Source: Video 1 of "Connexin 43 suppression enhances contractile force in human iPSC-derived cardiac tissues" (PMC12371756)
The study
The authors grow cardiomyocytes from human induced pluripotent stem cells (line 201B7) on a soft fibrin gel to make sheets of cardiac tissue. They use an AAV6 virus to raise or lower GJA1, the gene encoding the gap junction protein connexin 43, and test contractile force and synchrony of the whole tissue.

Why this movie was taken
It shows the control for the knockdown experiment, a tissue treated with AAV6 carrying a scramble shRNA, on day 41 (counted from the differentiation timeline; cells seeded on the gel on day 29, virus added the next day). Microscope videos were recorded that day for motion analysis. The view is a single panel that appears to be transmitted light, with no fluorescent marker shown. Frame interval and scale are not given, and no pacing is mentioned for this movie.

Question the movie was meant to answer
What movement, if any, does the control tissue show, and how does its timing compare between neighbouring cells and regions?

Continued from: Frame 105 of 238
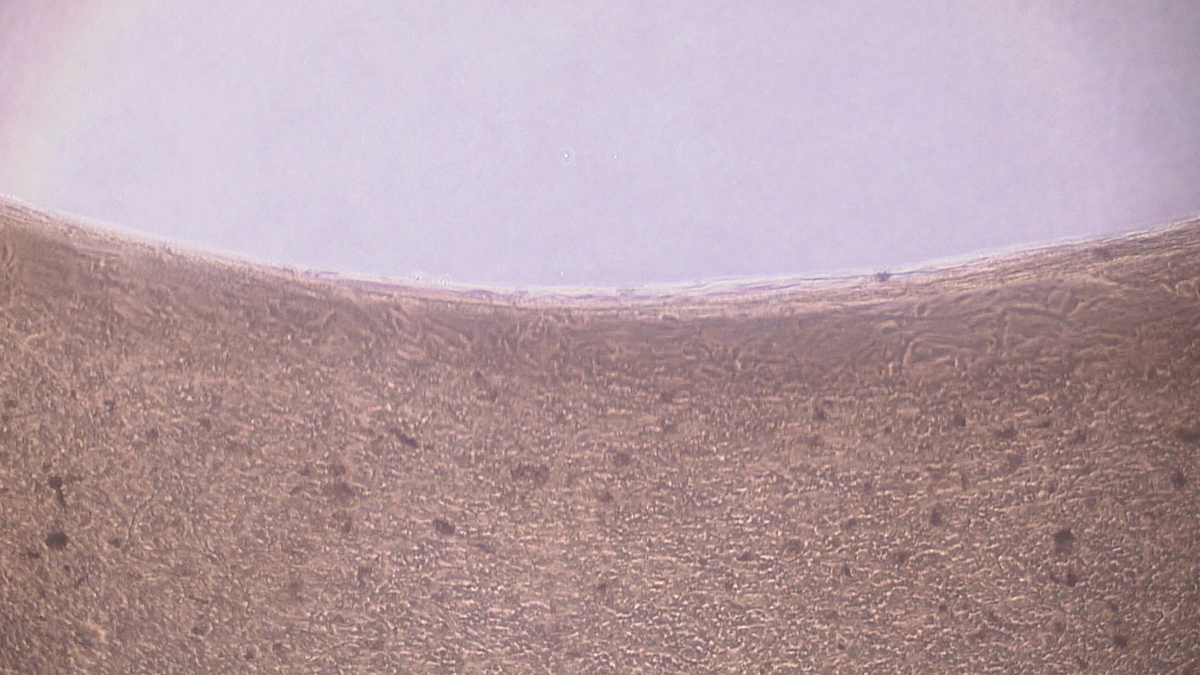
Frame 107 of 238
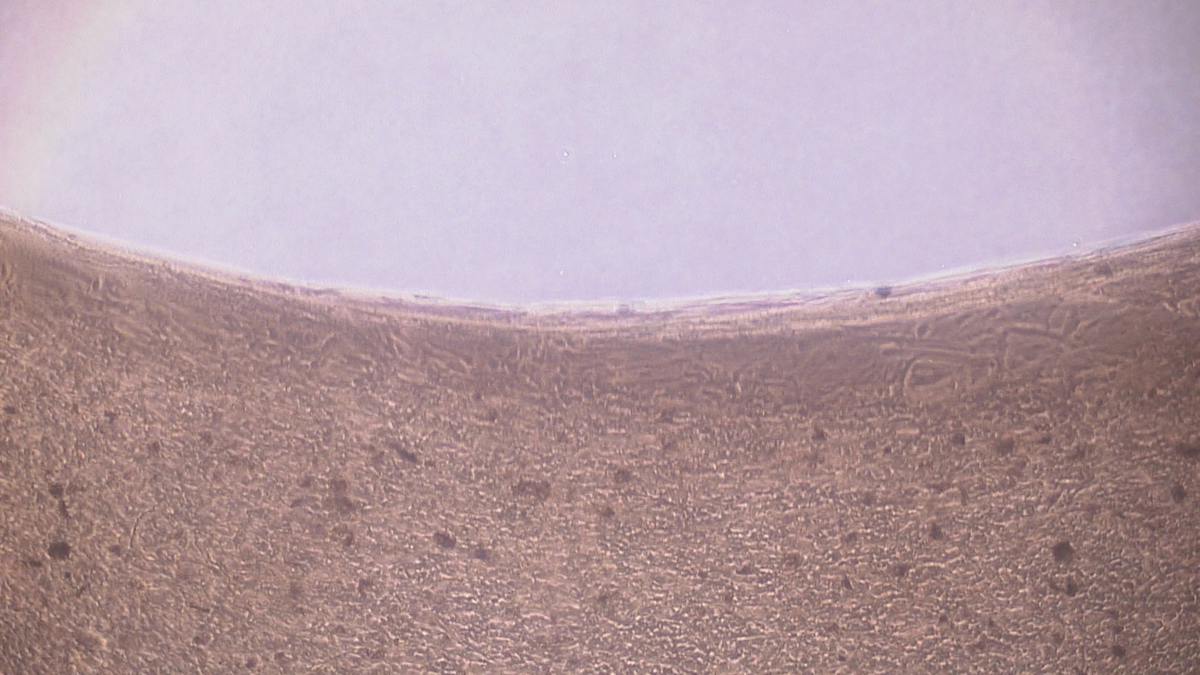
The cardiomyocytes are now clearly shortening in a third beat, which confirms the onset suspected at frame 105. The rim and the clumps just behind it move inward by large, nearly equal steps over two frames, much as in the second beat at the same stage. The early contraction is therefore closely repeated, as expected if the sarcoplasmic reticulum refills enough during each rest to release a similar amount of calcium.

The deepest central clumps again move only about two-thirds as far as the rim, so the tissue between them is being compressed. Smearing along the direction of travel reaches the deeper cells at frame 106, and clumps on both sides already move in that step. Any delay between these regions is therefore shorter than about a frame. This fits rapid gap-junction conduction in the control sheet, although mechanical pull through the gel still cannot be excluded.

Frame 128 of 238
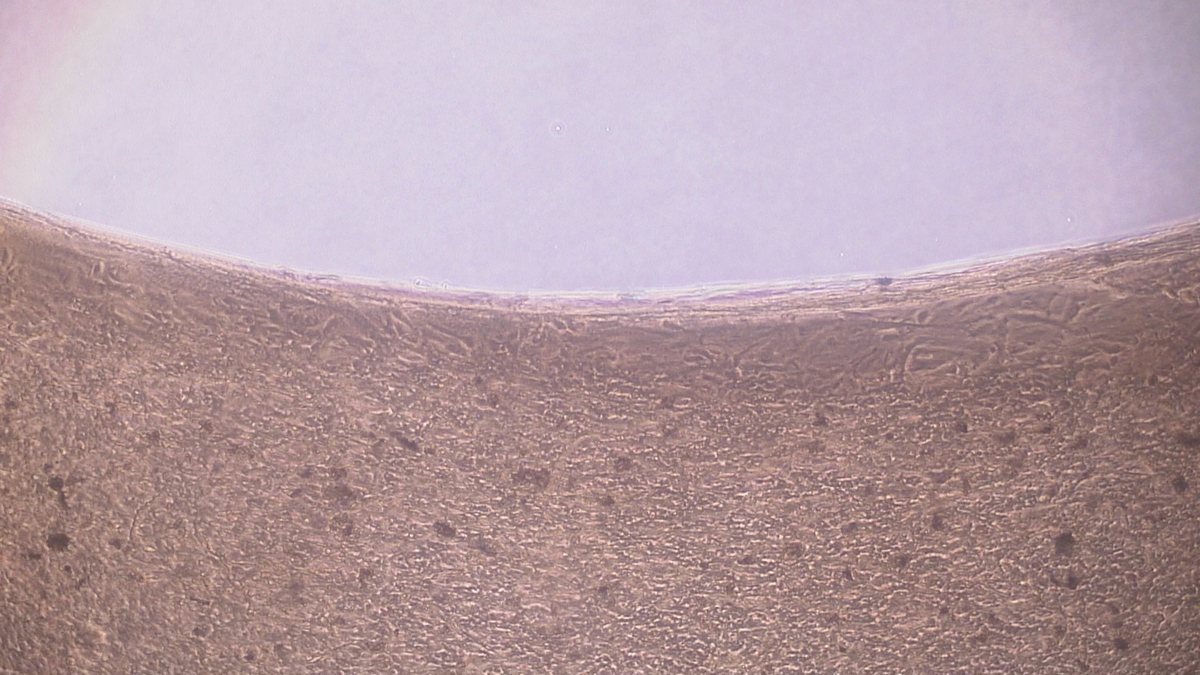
The cardiomyocytes have completed the shortening phase of the third beat and are now relaxing. From frame 107 the rim and central clumps cover about the last third of their inward travel, nearly all of it by frame 111, and peak at about frames 112 to 113. They have given back about a tenth by frame 117 and recoil faster through frame 128. The peak again falls about 7 to 8 frames after onset and half the return about 19 to 20 frames after onset, as in the second beat. That suggests action potential duration and calcium clearance vary little from beat to beat.

From the plateau, the deep lateral clumps have returned only about two-thirds to three-quarters as far as the central ones, and the rim has narrowed, repeating the uneven recoil. Deep clumps on the side that leads each beat reach half return a little under half a frame before those on the other side. Repolarisation following the order of activation would explain this, but shared elastic recoil could also contribute. More than four-fifths of the travel has been recovered by frame 128 and the last step is only slightly smaller, so relaxation is not quite finished.

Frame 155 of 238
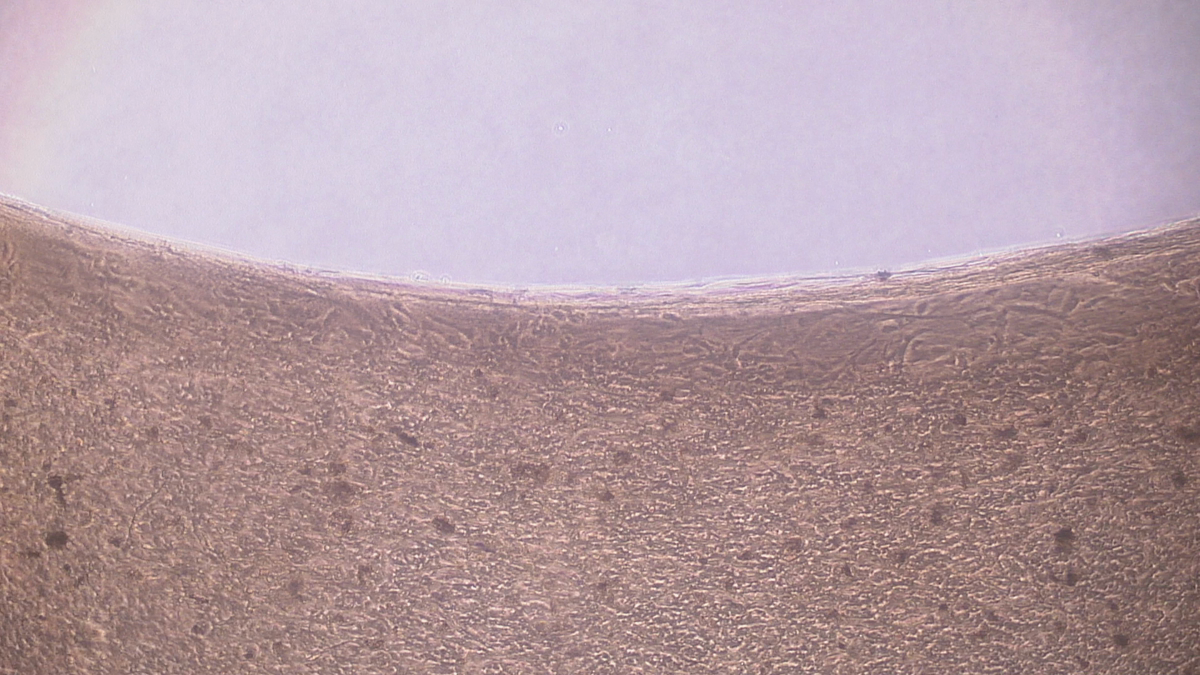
The cardiomyocytes have finished relaxing from the third beat, rested in diastole and just begun a fourth beat. The rim and central clumps recoil most of the remaining way toward the cell-free area by frame 133, creep slightly further until about frames 137 to 141, then hold nearly still through frame 154. This slowing tail fits the last cross-bridges detaching as calcium falls, with drag in the fibrin gel probably slowing the final return. The deep clumps on one side move only about half as far as the central ones, again favouring local recoil over field drift.

At frame 155 the sheet makes a very small inward shift, a few percent of a full beat, while outlines are still mostly sharp. It is several times larger on the side that led earlier beats than on the other, with a smooth gradient between them, so this frame seems to catch activation or its pull partway across the sheet. The start comes about 50 frames after the third, on the same rhythm. The quiet rest, with no isolated twitching visible between beats, suggests that no region is firing independently, as expected of well-coupled tissue.

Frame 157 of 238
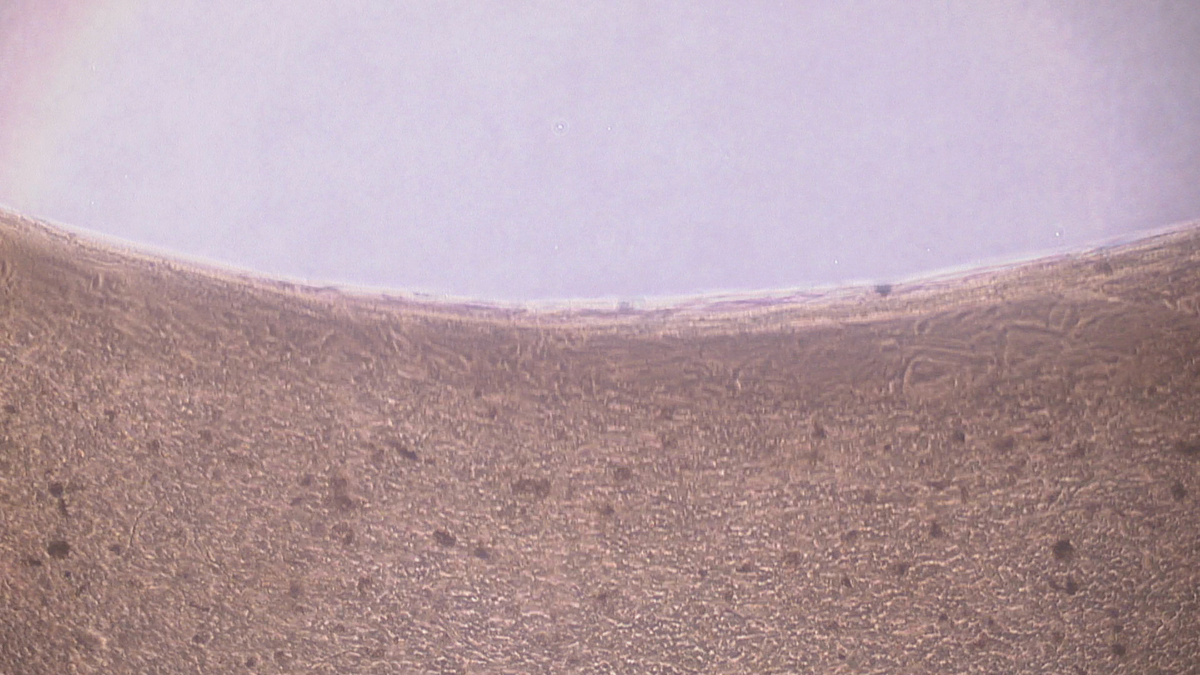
The cardiomyocytes are shortening quickly in the fourth beat. The rim and the clumps just behind it move inward by large, similar steps at frames 156 and 157, after the faint first shift at frame 155. Timed from the steep part of the rise, the intervals so far are all about 50.3 frames and differ by only about a tenth of a frame. The beats therefore keep a very steady rhythm. A single dominant pacemaker site with little variation would explain this, although unreported pacing would too.

The deepest central clumps again move only about two-thirds as far as those nearer the rim, so the tissue between them shortens. The deep clumps on both sides move in the same steps, although those on the leading side move less. That difference in size probably reflects local force or tethering, because the side that moves less is also the one that starts slightly earlier. The order is the same as in earlier beats. This still fits gap-junction coupling, with mechanical pull remaining an alternative.

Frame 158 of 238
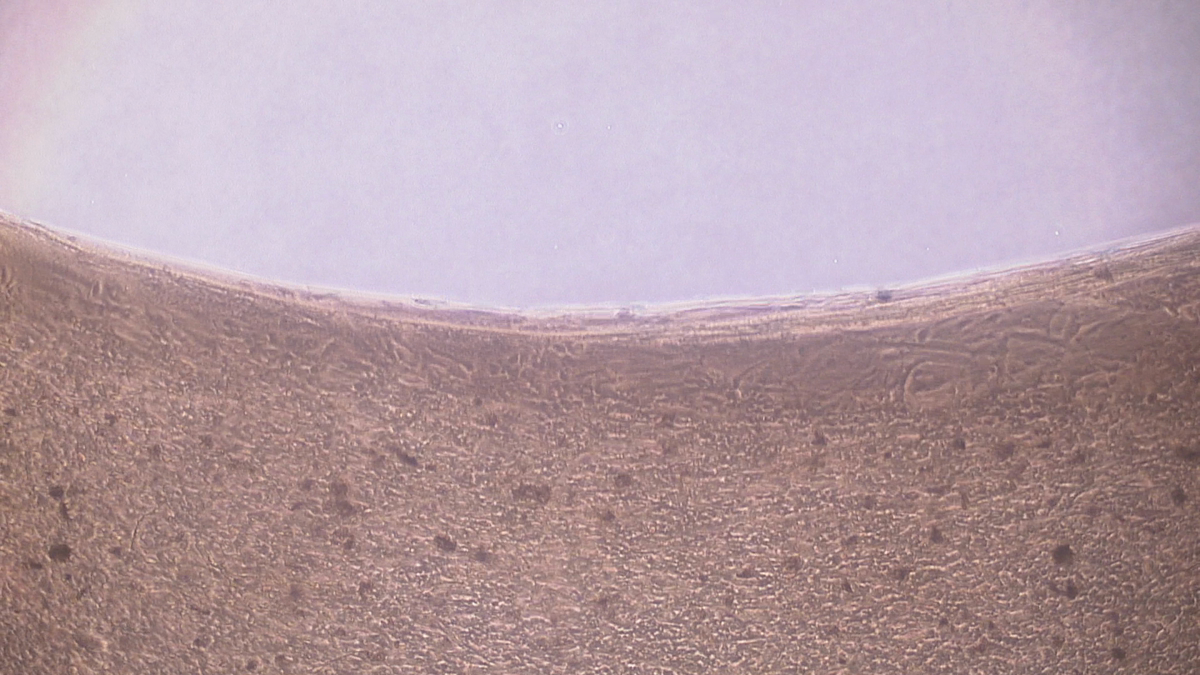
The cardiomyocytes are still shortening, with roughly three-quarters of the inward travel made and the pace just starting to fall. The tissue just behind the rim moves inward furthest, nearly twice as far as the deeper central clumps, so the cells between them are being compressed within this single step. Cell outlines that were smeared along the direction of travel at frame 157 are now sharper, though still softened near the rim. The tissue therefore probably moved more slowly during this exposure as force approaches balance with the stretched gel, although it has not reached a plateau.

The inner side of the rim also moves slightly further than its outer edge, so the band begins to widen. This repeats the first beat and supports the idea that contracting cells pull on a more passive rim.

The deep clumps on both sides move inward by smaller amounts in the same step, and those on the leading side are slightly further through their own travel. That fits rapid spread through gap junctions in the control tissue, but mechanical pull would also keep them nearly in step.

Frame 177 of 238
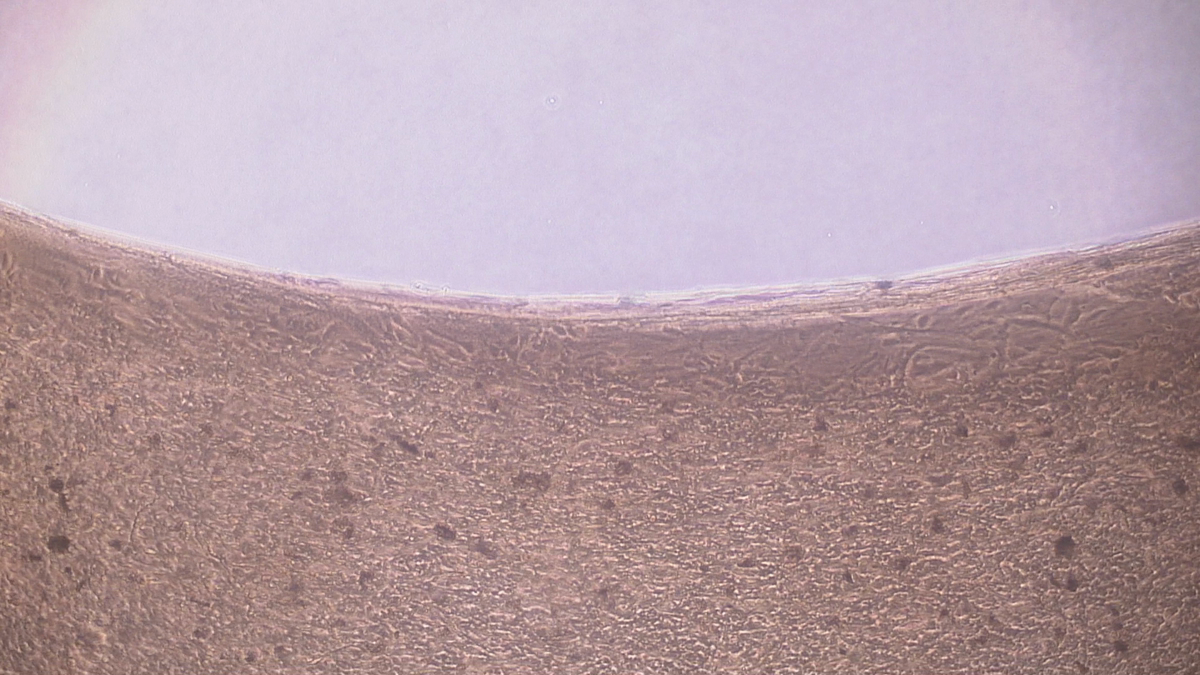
The cardiomyocytes have passed the peak of the fourth beat and are now relaxing. The rim and central clumps make the last quarter of their inward travel mostly by frame 161 and peak at about frames 162 to 163. The return begins almost at once, reaches about a tenth of the travel near frame 168, and is faster through frame 177, with no slowing yet. The peak again falls 7 to 8 frames after onset and half the return about 20 frames after onset, so the time course matches the earlier beats. Calcium release and clearance are therefore probably much the same in each cycle.

The rim band widens through the plateau and narrows during recoil, as expected if contracting cells stretch a more passive edge that then springs back. The deep lateral clumps have moved back only about three-quarters as far as the central ones since frame 158, and both sides do so by similar amounts. The side that starts each beat first also reaches half return a little under half a frame earlier. That order fits repolarisation following activation in a well-coupled sheet, although shared elastic recoil could modify it.

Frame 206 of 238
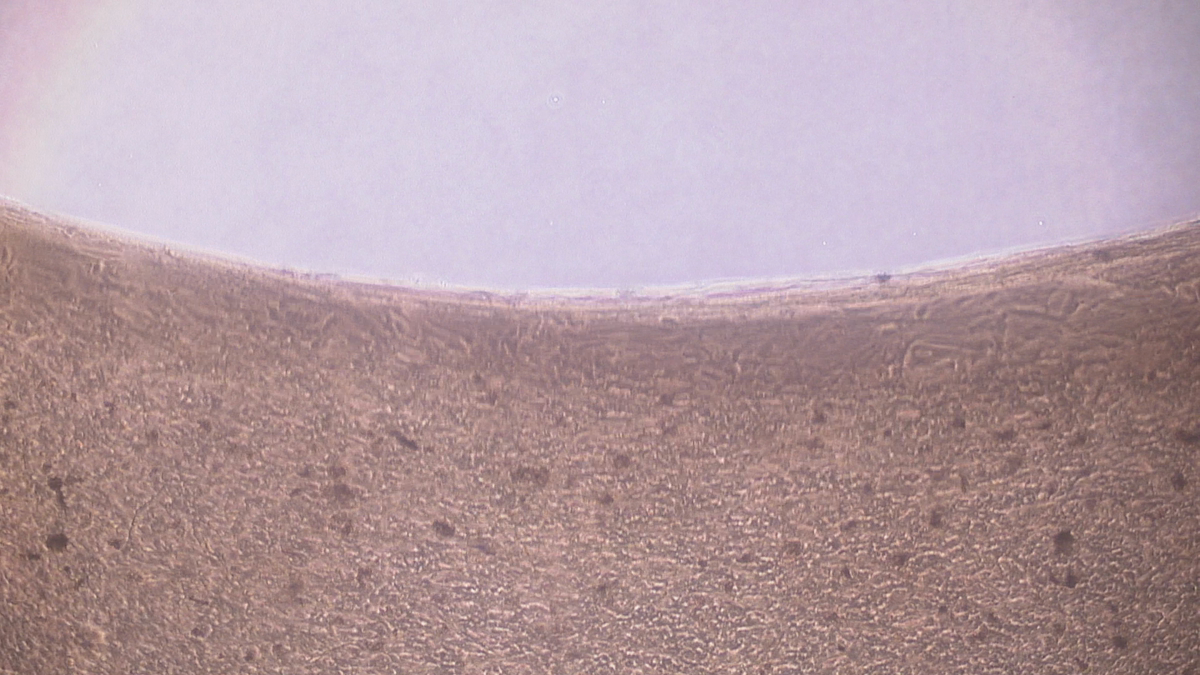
The cardiomyocytes have completed a fourth relaxation, rested and begun a fifth beat. The rim and central clumps recoil most of the remaining way toward the cell-free area by frame 182, creep slightly further until about frames 187 to 191, then hold nearly still through frame 205. The quiet rest, with no isolated twitching visible, again suggests that no region fires on its own.

By frame 206 the rim and central clumps have edged inward, and outlines smear along that direction across the width near the rim, while the deeper central cells stay sharper. The small shift resembles earlier first-motion frames, so the onset is recent, about 50 frames after the fourth. The deep clumps on the leading side have covered more of their own travel than those on the other side, so the sheet starts from the same side again. One stable pacemaker site recruiting a well-coupled sheet would explain both the steady rhythm and the repeated order, although unreported pacing or mechanical pull could also contribute.

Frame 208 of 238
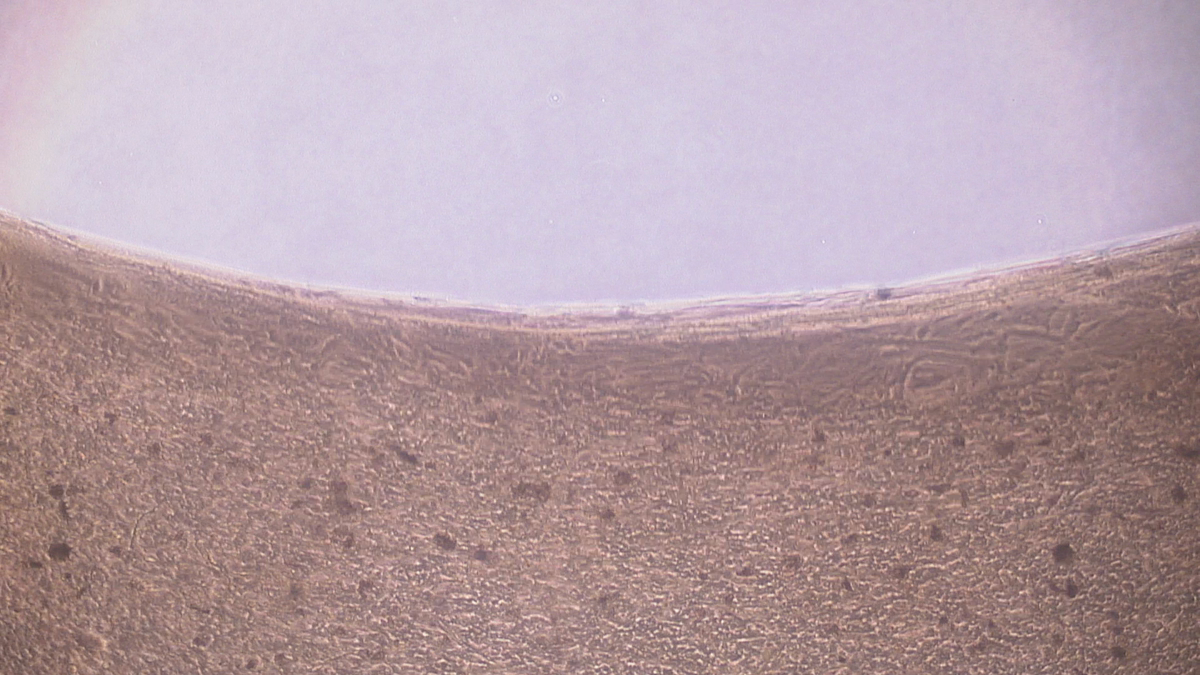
The cardiomyocytes are now clearly shortening in a fifth beat, which confirms the onset suspected at frame 206. The rim and the clumps just behind it move inward by large, nearly equal steps at frames 207 and 208, so the tissue is still shortening quickly rather than levelling off. The inner side of the rim moves somewhat further than its outer edge and the band begins to widen, again as if contracting cells were pulling on a more passive edge.

The deepest central clumps and the deep lateral ones move only about 40 to 55 percent as far as the central tissue just behind the rim, least on the leading side, so the cells between are compressed. The lateral clumps on both sides are already moving in the first step. Across five beats, then, the same side has started first by about a fifth of a frame, and no region has missed a beat or contracted independently. That fits dependable gap-junction coupling in this control, with activation spreading the same way each time, although mechanical pull remains an alternative.

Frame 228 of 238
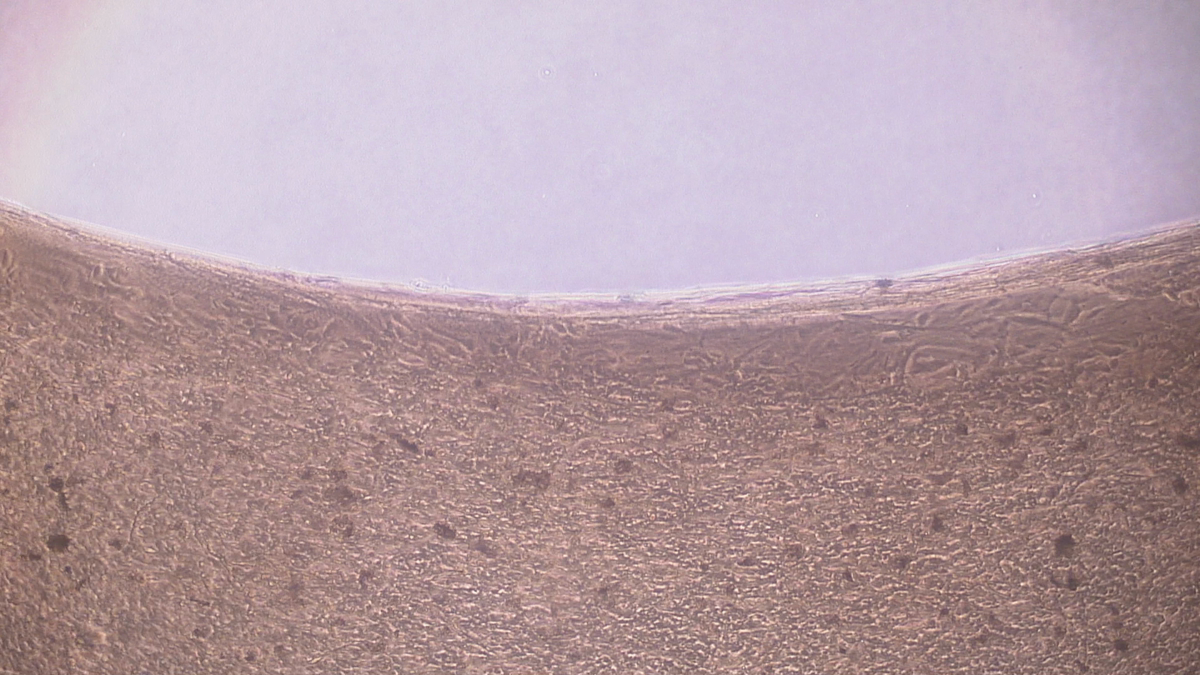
The cardiomyocytes have passed the peak of the fifth beat and are recoiling toward the cell-free area. From frame 208 the rim and central clumps cover nearly all of the last third of their inward travel by frame 211 and peak at about frames 212 to 213. About a tenth of the travel has been given back by frame 218; recoil is faster through frame 228, with no clear slowing yet. The peak again falls about 7 frames after onset and half the return about 20 frames after onset, so calcium release and clearance have probably kept the same time course over five beats.

By frame 228 the tissue has moved back past its frame 208 position, and the deep lateral clumps on both sides have returned about two-thirds to four-fifths as far as the central ones. The rim has narrowed, as expected of a passive edge springing back. The side that starts each beat first reaches half return a little under half a frame before the other, as in every earlier beat. That fits repolarisation following activation across a well-coupled sheet, although shared elastic recoil could also shape it.

